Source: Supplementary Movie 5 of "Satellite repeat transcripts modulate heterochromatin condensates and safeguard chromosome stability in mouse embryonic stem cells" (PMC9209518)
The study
The authors work with mouse embryonic stem cells and ask what RNA transcribed from major satellite repeats (MSR) does in heterochromatin. These repeats are the main DNA of chromocenters, the nuclear foci where heterochromatin from different chromosomes clusters. They lower MSR RNA with LNA-DNA gapmers and use GFP gapmers as the control.

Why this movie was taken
It is a fluorescence recovery after photobleaching (FRAP) example from a living cell transfected with MSR gapmers; a separate movie shows a control. The cell makes doxycycline-induced TALE-MSR-mClover (green), a DNA-binding protein that targets major satellite DNA and so labels chromocenters. A laser pulse bleaches a small region around one chromocenter; the others are left unbleached. Spinning disk confocal, one image per second for 310 s (310 frames); the methods put the pulse after the first ten frames. Single panel. No clock, scale bar or mark of the bleached spot is seen in the two frames checked.

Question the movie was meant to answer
How does the green signal at the bleached chromocenter behave over time in a cell treated with MSR gapmers, compared with unbleached chromocenters?

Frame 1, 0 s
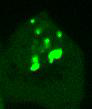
Chromocenters in this living mouse embryonic stem cell gather the major satellite DNA of several chromosomes into compact heterochromatin, and TALE-MSR-mClover marks them by binding that repeat sequence. Each focus holds a bound pool of the TALE, while the faint haze across the rest of the cell is probably unbound or weakly bound protein, although the nuclear edge is not clear enough to separate nucleoplasm from cytoplasm. Bound molecules should leave the repeats and be replaced from the free pool, so after bleaching, the return of signal will report how readily the TALE exchanges and moves through the chromatin. Gapmers have lowered MSR RNA here, so the experiment asks whether that transcript influences this mobility; a verdict needs the control cell.

The cell is still in its pre-bleach steady state. The TALE is strongly concentrated in one large, irregular chromocenter with a short protrusion and in a two-lobed neighbour, with four smaller foci nearby. The lobes could be satellite clusters touching or fusing, or separate clusters overlapping in the optical section; one frame cannot say. The two largest look saturated, so their internal organisation and modest changes in TALE content may be hidden. No focus yet shows a bleaching loss.

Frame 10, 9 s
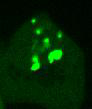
The chromocenters mostly hold their TALE-MSR-mClover content through the pre-bleach baseline, so binding and release at the repeats are probably close to balance. That balance is compatible with either fast or slow exchange: a constant total cannot reveal turnover, which is why a bleach is needed to mark one population. All six main foci persist. Among the smaller, unsaturated ones, the focus near the cell's edge dims by about a fifth and the upper one brightens by about a tenth, while the central one holds. Opposite changes within nine seconds fit a slight tilt or focal drift better than imaging bleaching or TALE release. The saturated pair could hide a small change.

The foci also keep their arrangement, with only slight shifts, as expected for large heterochromatin domains held within surrounding chromatin. The two-lobed chromocenter neither merges nor separates, and at 9 s its lobes are linked by bright signal along one side, which could be a real connection or an overlap. Faint, changeable signal between the foci may be TALE on dispersed or out-of-focus satellite DNA. No chromocenter has yet lost signal to the bleaching pulse.

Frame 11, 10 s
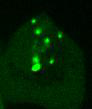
The laser pulse has destroyed the mClover signal on most of the large chromocenter, and within one frame its main body falls to about the level of the surrounding haze. Loss this abrupt and local fits bleaching, not heterochromatin disassembly: the satellite DNA and its bound, now dark TALE are presumably still there. Recovery will therefore need dark molecules to leave and fluorescent ones to bind.

The former protrusion survives as a small focus. It may be an unbleached edge of the same chromocenter or a separate satellite cluster touching it, so my earlier description of a single chromocenter is uncertain. The unbleached foci persist, as does the dim pool that could supply replacement TALE. The central and edge foci, neighbours of the bleached body, each lose roughly a fifth of their signal in this same frame, and the two-lobed neighbour dims slightly in its upper lobe. Stray bleaching could explain these steps, but the upper focus brightens at the same moment, so a small focal jump is also possible. No refilling of the bleached body is visible yet, but this first post-bleach frame cannot reveal the exchange rate.

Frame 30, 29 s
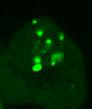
Fluorescent TALE-MSR-mClover is now replacing bleached molecules on the chromocenter's satellite DNA. Its body is barely above the haze at 13 s, clearly visible by 16 to 20 s, and by 29 s it shows about two-fifths of its pre-bleach displayed signal, still well below its saturated two-lobed neighbour. The signal returns over a broad, irregular body where the bleached one lay, which supports intact heterochromatin that lost only its fluorescence.

The whole body brightens together, with no clear front advancing from the surviving protrusion, so binding from the free pool probably contributes much of the recovery; spread within the chromatin could still add to it. The protrusion now adjoins the refilled body and looks dimmer, as if its fluorescent TALE were exchanging with dark molecules, but a focal shift could also explain this. The unbleached foci change far less: the upper one rises slightly, while the edge and central ones stay below their pre-bleach level. The loss and rapid return are therefore specific to the bleached site. Whether MSR RNA loss sets this pace requires the control.

A small, bright particle appears beside the chromocenters from 13 s, moves slowly away and fades by about 24 s. It travels independently of them, so it is probably not a chromocenter; it may be a TALE-bearing cytoplasmic particle passing through focus.

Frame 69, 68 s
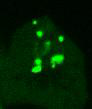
The bleached chromocenter keeps exchanging its dark TALE-MSR-mClover for fluorescent molecules. Its patchy signal at 36 to 42 s becomes a continuous bright body by 55 s, and by 68 s it shows roughly two-thirds to three-quarters of its pre-bleach displayed signal, with only the brightest core near display saturation. Much of its TALE is therefore mobile on a scale of tens of seconds while the satellite DNA stays clustered. Because the pre-bleach body was itself saturated, these fractions are upper limits, and no reliable half-time can be read.

Recovery is uneven: the main body gains most, while the arm leading to the protrusion stays dimmer, probably because it holds less satellite DNA in this plane. The protrusion never becomes a source of a spreading front, which still favours supply from the free pool.

Among the unbleached foci, the central one fades while the one near the cell's edge brightens. These opposite changes are probably a nuclear tilt or focal shift, which may also contribute to the apparent recovery. The two-lobed neighbour stays bright, with no obvious drain on its TALE. The small particle seen earlier, or a similar one, brightens again from about 35 s and leaves the field by 50 s.

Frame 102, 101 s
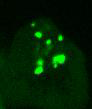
The bleached chromocenter keeps gaining TALE-MSR-mClover, but more slowly than during its steep early recovery. Its displayed signal rises from about 70 percent of the pre-bleach level at 68 s to between 80 and 90 percent at 101 s, and its saturated core spreads, so exchange of dark molecules is still going on. Saturation before the pulse makes these values upper limits. The protrusion stays small and distinct beside the body.

The nucleus, or the whole cell, appears to be turning by about five degrees. The upper foci drift one way, the two-lobed and bleached chromocenters drift the other, and their arrangement is largely kept, as expected if heterochromatin domains move together with their surroundings. Some out-of-plane tilt probably accompanies this: the central focus sharpens and regains signal while the outermost upper focus fades. The regained signal supports a focal cause for its earlier fading. The upper lobe of the unbleached pair also dims while the lower stays saturated; this too is probably focal, and suggests the lobes lie at different depths.

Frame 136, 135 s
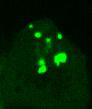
The bleached chromocenter completes most of its visible recovery in this interval. Its TALE-MSR-mClover signal climbs to about nine-tenths or more of the pre-bleach displayed level by 135 s, and the rise flattens. The dimmer arm beside the protrusion fills in by about 107 to 112 s, and the saturated core enlarges. This suggests that exchange is slowing in the bright core while the weaker arm catches up, although a focal change could also reveal the arm. Saturation before the pulse prevents calling recovery complete. The protrusion now abuts the body as a short stub; whether the two are one chromocenter or touching clusters remains open.

The nucleus or cell keeps rotating in the same direction, by about seven degrees, carrying the foci as a largely coherent set. The central focus fades again and the upper foci lose some signal, while the outermost one brightens slightly. These mixed changes favor continuing tilt, but mild imaging bleaching could contribute to the losses. No unbleached chromocenter disperses or visibly drains in step with the recovery.

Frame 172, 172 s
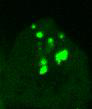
The bleached chromocenter holds its replenished TALE-MSR-mClover, probably now close to a steady exchange like that before the pulse. Its core stays saturated from 135 to 172 s with no clear net growth, although saturation still hides slow gains or losses. The stub from the protrusion joins the body through a brighter neck from about 153 s, which could be late TALE replacement in a satellite bridge or a change in viewing angle. The body's more slanted outline fits either a turning or a reshaping chromocenter.

The foci no longer move as one rigid in-plane rotation: the bleached chromocenter shifts toward the edge focus while the upper foci largely keep their spacing. Nuclear tilt or local chromatin deformation could do this. The edge focus fades between 160 and 172 s while the central one stays brighter than at 135 s, which favours tilt over a shared loss of TALE. The unbleached pair's lobes stand further apart, with a clear dimmer gap between them from about 150 s. They may be separating slightly, but a focal change that hides a connection between them is as likely.

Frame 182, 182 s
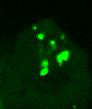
The bleached chromocenter keeps its replenished pool of TALE-MSR-mClover, with exchange probably near balance: its core stays saturated without visible growth. The neck to the stub is now broad and continuous while the tip remains dim, so the bridge has persisted. Late TALE replacement or a changed viewing angle could still explain it.

The chromocenters shift together by a small distance, largely keeping their arrangement, which fits the nucleus or whole cell moving rather than heterochromatin rearranging. The edge focus fades further, and the outermost upper and central foci also weaken slightly. With no clear opposite gain this time, a focal shift fits as well as tilt, and some imaging bleaching may add to it. The two lobes stay distinct.

A small bright spot comes into view at the field's border, far from these foci, and moves against their shift. It resembles the moving particle seen in the first minute and is probably outside this group of chromocenters, perhaps a TALE-bearing cytoplasmic particle or a neighbouring cell's focus; its motion says nothing about recovery.

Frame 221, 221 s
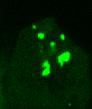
The bleached chromocenter keeps its replenished TALE-MSR-mClover pool. Its core stays saturated with no clear net growth from 182 to 221 s, so exchange is probably still near balance, though saturation would hide small changes. The stub's tip brightens by 215 s and remains attached. Because the whole body is also changing outline, late TALE replacement and a changed viewing angle remain hard to separate.

The edge focus regains signal throughout, most of it by about 208 s, and looks sharper and brighter by 221 s. This reversal makes lasting imaging bleaching an unlikely main cause of its earlier fading and favours movement through the focal plane, although TALE rebinding could contribute. The central focus weakens slightly, which fits renewed tilt.

The unbleached pair is linked along one side again by about 190 to 195 s, and the link is brightest near 221 s while the upper lobe gains signal. The lobes were already linked in this way before the bleach, so a satellite connection or overlap coming back into focus is likelier than new fusion. The distant spot disappears and returns near the field's border, consistent with a particle crossing the focal plane or leaving the field.

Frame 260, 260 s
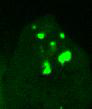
The bleached chromocenter keeps its replenished TALE-MSR-mClover, and its exchange is probably still near balance: the core stays saturated from 221 to 260 s without clear net growth. The stub's base blends into the body while its tip shortens and dims. Continued TALE replacement alone would not dim the tip, so a changing viewing angle or local reshaping now explains the stub better.

The unbleached pair's bridge thins to about 241 s and becomes bright again by 253 to 260 s, while the upper lobe loses signal from about 241 s and ends dimmer. Such reversal within seconds fits a satellite connection or overlap moving through focus better than progressive fusion. The edge focus keeps its signal, and the outermost one brightens before fading by 260 s, again without a shared trend. The chromocenters otherwise hold their arrangement, so heterochromatin stays clustered while its TALE remains exchangeable.

The distant spot moves back and forth near the field's border, independently of the foci, so leaving the field may explain some of its earlier disappearance.

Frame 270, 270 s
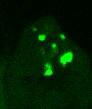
The bleached chromocenter keeps its replenished TALE-MSR-mClover, and its exchange is probably still near balance: the body stays saturated from 260 to 270 s without clear net growth, and the short, dim stub remains attached. Saturation still hides small gains or losses.

The chromocenters shift together in one direction over these 10 s, with the edge focus lagging a little. This fits movement of the nucleus or whole cell, with slight tilt or deformation, better than heterochromatin domains migrating independently. The edge and outermost foci dim during the shift, and by 268 to 270 s the unbleached pair's upper lobe becomes dimmer and patchier while its lower lobe stays bright. The large upper focus keeps its signal, so a focal change explains these losses better than general TALE release, although some imaging bleaching may contribute. The pair's bridge persists, but fusion is still not established.

The distant spot disappears at the field's border by 263 s, so it has probably moved out of view.

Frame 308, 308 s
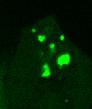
The bleached chromocenter ends this interval still holding its replenished TALE-MSR-mClover, as bright on this saturated display as the unbleached pair's lower lobe. Roughly two-thirds of its displayed signal was back by 68 s and about nine-tenths by 135 s, so much of its TALE exchanges within one to two minutes while the satellite DNA stays clustered. Saturation before the pulse makes those fractions upper limits and prevents a mobile fraction from being read. The body turns from slanted to blockier between about 295 and 308 s while a faint stub remains, which fits tilt or local reshaping better than further recovery.

From about 289 s the bleached chromocenter and the pair shift further than the upper foci, so the nucleus or cell is probably tilting or deforming slightly again. The outermost focus dims to about 283 s, then brightens clearly by 308 s, and the pair's upper lobe also regains signal, so movement through focus, not imaging bleaching or TALE release, is the main cause of those losses. The cell-wide haze has nevertheless fallen by about a quarter since the start, so some imaging bleaching probably runs underneath. The distant spot returns near its earlier place, so its absence was only temporary.

This cell shows mobile TALE after gapmer treatment; whether MSR RNA loss changed that mobility needs the control.

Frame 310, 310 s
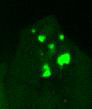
The bleached chromocenter did not visibly change its TALE-MSR-mClover content over these last two seconds. Its core remains saturated, as expected if binding and release are near balance, although saturation would hide small changes. The stub dims slightly and the body keeps nearly the same outline, so no reshaping of the heterochromatin can be read from so short a step.

The unbleached foci show only small losses: the outermost, central and large upper foci and the unbleached pair's lower lobe dim slightly, while the edge focus looks less sharp without losing total signal. Changes of this size also occur between neighbouring frames, so they probably reflect noise and small movements through focus and say nothing clear about TALE release. The pair stays bridged, with fusion still unproven.

The satellite clusters thus persist while their TALE exchanges; only the control can show whether losing MSR RNA altered the exchange rate.

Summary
Major satellite DNA from several chromosomes clusters into chromocenters, and TALE-MSR-mClover binds its repeats, leaving a dim pool elsewhere that is probably free or weakly bound. The chromocenters mostly hold steady, apart from small opposite changes in two foci, until the pulse at 10 s destroys most of the signal in one large chromocenter. Its DNA and dark TALE presumably remain, so recovery needs dark molecules to leave and fluorescent ones to arrive. The body is barely visible at 13 s, clear by 16 to 20 s, and at about two-fifths of its starting displayed signal at 29 s. It becomes continuous by 55 s and regains roughly two-thirds to three-quarters by 68 s, 80 to 90 percent by 101 s and about nine-tenths or more by 135 s. A weaker arm fills by about 112 s. After 135 s the body changes shape but gains little through 310 s. The refilled body lies where the bleached one did, so the heterochromatin stayed clustered while its TALE exchanged. Meanwhile the nucleus or cell turns by about 12 degrees between 68 and 135 s, shifts and probably tilts, making several unbleached foci brighten and fade without a shared trend. A bright particle, probably not a chromocenter, passes through the field at 13 to 50 s, and a similar one appears near the border after 171 s.

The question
The bleached chromocenter recovers about half of its displayed TALE signal within roughly half a minute of the pulse and most of it within two minutes, then stays bright. The frames at 10, 29, 68, 101 and 135 s show the recovery, and those to 310 s show its persistence. The unbleached chromocenters all persist, but they are not constant: the upper one brightens, the outermost one fades, and the central and edge foci lose about a fifth at the pulse, perhaps from stray bleaching or a focal jump. None shows the same near-total loss and return. The whole-cell haze falls by about a quarter, so mild imaging bleaching is likely.

The companion control (Supplementary Movie 4, GFP gapmers) recovers more slowly: its bleached chromocenter shows about a third of its starting displayed signal at 68 s, about half at 135 to 170 s, and 56 percent at 300 s, while its unbleached foci slowly dim. In other mouse embryonic stem cells, a similar satellite-binding TALE also recovered gradually over 7 minutes, with about 20 percent still immobile [PMC3973286]. Faster exchange in this cell fits a more open or dynamic heterochromatin after MSR RNA loss. Yet this is one cell per condition. Both bleached bodies were saturated before the pulse, more so here, so recovery is overestimated and the contrast may be inflated. The movie answers the question clearly in qualitative terms; proof of an effect of MSR RNA needs unsaturated measurements in many cells.

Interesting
1. The bleached body brightens across its whole area, with no front spreading from the surviving protrusion. TALE may enter mainly from the free pool, with binding limiting the pace. I am moderately confident. Bleaching half of a chromocenter, an approach that detects preferential internal mixing [PMC9758202], with unsaturated imaging and different spot sizes, would separate diffusion from binding.

2. The unbleached pair is linked along one side at 9 s, shows a gap at 150 to 172 s, and is linked again by about 190 to 195 s; the link is brightest near 221 s, thinner near 241 s and bright again by 260 s. Satellite clusters might be joined by a flexible connection, but overlap moving through focus is at least as likely. My confidence in a real link is low. Fast three-dimensional imaging, with bleaching of one lobe, would test it.

3. The upper focus gains about half its signal between 0 and 172 s and stays bright at 310 s, while the outermost one ends at less than half. TALE might redistribute between chromocenters, but tilt is likelier. My confidence in redistribution is low. Summed intensities from z-stacks, with a separate DNA label, would decide.

